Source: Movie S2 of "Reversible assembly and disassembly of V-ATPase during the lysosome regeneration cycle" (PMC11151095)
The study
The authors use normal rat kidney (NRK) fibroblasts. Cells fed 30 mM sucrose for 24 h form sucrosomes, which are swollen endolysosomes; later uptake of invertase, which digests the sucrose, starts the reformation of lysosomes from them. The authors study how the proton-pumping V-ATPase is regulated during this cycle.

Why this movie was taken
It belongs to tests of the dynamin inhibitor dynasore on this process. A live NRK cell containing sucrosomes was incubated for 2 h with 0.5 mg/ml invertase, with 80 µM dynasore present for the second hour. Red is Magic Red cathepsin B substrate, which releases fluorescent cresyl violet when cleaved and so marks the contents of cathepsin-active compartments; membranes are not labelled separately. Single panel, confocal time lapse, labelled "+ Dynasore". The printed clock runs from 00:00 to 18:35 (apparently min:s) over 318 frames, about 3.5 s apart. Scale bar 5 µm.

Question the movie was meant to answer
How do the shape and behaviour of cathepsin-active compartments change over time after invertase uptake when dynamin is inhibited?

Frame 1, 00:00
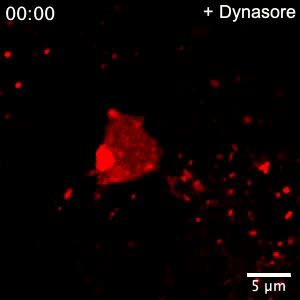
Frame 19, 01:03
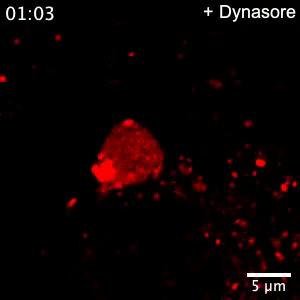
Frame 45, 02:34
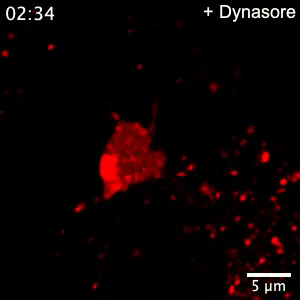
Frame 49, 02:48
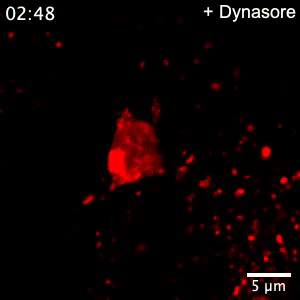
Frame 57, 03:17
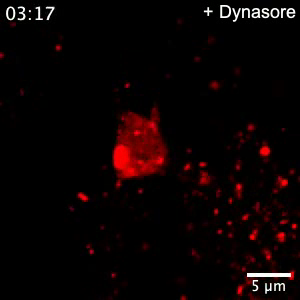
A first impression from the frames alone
A bright body stays unmixed for 18 min and changes between a flat cap, a round disc and a lens, like a lumenal droplet wetting the membrane. Frames: the body keeps a sharp inner border throughout. It is oval at 00:00, a flattened strip with a straight inner edge near 06:51, irregular near 10:37-11:08, a compact disc about 2 µm across at 12:12-12:50, bulging at 13:47-14:36, and a lens inside one smooth outline at 18:21. Knowledge: free cresyl violet in a shared aqueous lumen should spread within seconds, so either a membrane or a binding dense phase keeps it apart. Inference: the cap-to-disc-to-lens changes suggest a deformable dense phase whose contact with the limiting membrane varies. A tightly pressed neighbour that does not fuse fully is the main alternative. The background explains neither.

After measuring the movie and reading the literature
A bright body persists at a lysosome's edge
In one swollen lysosome a bright body 2-3 micrometres long at its edge stays distinct for 18 minutes while its outline changes, and in one cell of a companion movie similar bright masses lie inside a single labelled membrane, but whether the body is a liquid droplet is untested.

What could not be tested comes first. The dynasore movie has no membrane label and no depth, so it cannot show whether its bright body is inside the swollen endolysosome or pressed against it. A ring test I added went against the embedded reading: parent-like signal nearly surrounds the body in only 4 of 309 frames.

What is seen is one body on one organelle. It was segmented in 318 of 318 frames, kept its bearing, and stayed brighter than a parent whose mask shrank from 43 to 26 um2. Its aspect ratio moved slowly, from 1.27 early to 1.74, 1.26 and finally 1.95, in the same order at three thresholds. Clipping hides the true contrast, and the body fades and returns around frames 178-210, so part of the change may be slicing.

Movie S1 shows V1G1-EGFP and Magic Red together in one cell without dynasore. Two of two large sucrosomes carry bright rim masses for 119 of 119 frames. If these were pressed neighbours with V-ATPase on their membranes, green should rise at the inner face. It does not: the excess is 4.9 against a rim amplitude of 110, and 0.6 against 136, with no frame above 25% of the rim in 119 and 118. A small third sucrosome was too noisy to judge, with 3 of 103 frames above that level. The published septum control uses Voa3, not V1G1, and an inner membrane lacking V-ATPase would be missed.

By inference the S2 body is slightly more likely than not (52%) a dense lumenal mass, such as clumped intralumenal membranes holding dye. EM of the same treatment shows vesicles and small lumps inside sucrosomes, and the group's earlier paper describes dense content in cathepsin-active endolysosomes. A separate vesicle remains a serious rival (35%): the body is edge-bound, the outline is indented beside it in 289 of 318 frames, bright rods join it in 5 of 309, and dynasore yields daisy chains.

The reader's wetting droplet has a plant precedent, but fluidity, exchange and contact angle are untested here; I give it 8%. The paper uses Movie S2 for retracting tubules, Fig. 3I gives only colocalization, and Fig. 2C omits the red channel of S1. What is left as new is a persistent bright domain seen live, of unknown material, in a very small sample. Half-bleaching with a membrane label in 3D would decide.

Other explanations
1. A separate, tightly pressed or dynasore-linked vesicle with its own contents: about 35%, raised after the ring test. FOR: the body is mostly edge-bound, enclosed in only 4 of 309 frames; bright rods are continuous with it outside the organelle in 5 of 309 frames (153, 229, 263, 264, 270), plus 149-150 by eye; outline indentation of 2 px or more beside it in 289 of 318 frames, 47 of 53 in the late period, though puncta and tubules contribute; the paper reports tethered sucrosomes and daisy chains under dynasore. AGAINST: S1 masses show no septum, but S1 had no dynasore. The paper describes daisy-chain lumens as interconnected, so an open link would need dye binding too.
2. Overlap along the optical axis as the whole explanation: about 11%. FOR: dimming at 178-210, clipping, no 3D. AGAINST: steady bearing for 18 min as the parent shrinks. Probably contributes to the shapes.
3. Display or compression artefact: about 2%. Clipping hides contrast but cannot make a body tracked through all frames; no frozen frames.

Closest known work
PMC5026700 (opened, passages) is nearest: same group, cells, dye and sucrose/invertase assay; cathepsin-positive endolysosomes contain intralumenal vesicles and diffuse dense content; tubules retract. It also calls cresyl violet membrane-impermeant. Left as new: a micrometre-scale bright domain persisting live (1 S2 organelle; 2 large S1 sucrosomes).
PMC7004041 (opened, passages): complex, partly multilamellar endosome lumens; no live cathepsin domain.
PMC8433588 (opened, passages): lumenal droplets wet plant storage vacuole membranes; same proposed geometry, different organism and cargo, liquid state studied there.
PMC11214096 (opened, passages): deflated model vesicles phase-separate; physical analogue only.
PMC3609765 (not opened, search abstract only): vacuoles with inner membranes and inclusions after PIKfyve inhibition.

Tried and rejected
Embedded-disc reading: ring test against it, 4 of 309 frames; withdrawn as support. Outline indentation: present in 289 of 318 frames, favours a neighbour but confounded by puncta and tubules. Interface bulges into parent in 273 of 318 frames; predicted by both models. Rim-contact fraction near zero: threshold mismatch, discarded. Whole-field focus proxy: no clear dip at 178-210, so z-movement is inferred. Parent intensity rises as area falls (Spearman -0.54): fits concentration, separates nothing. Upper S1 largest patch merges and splits, so not used as deformation. Small S1 sucrosome: too noisy for the septum test. A bright straight line inside one S1 sucrosome was seen but not pursued.

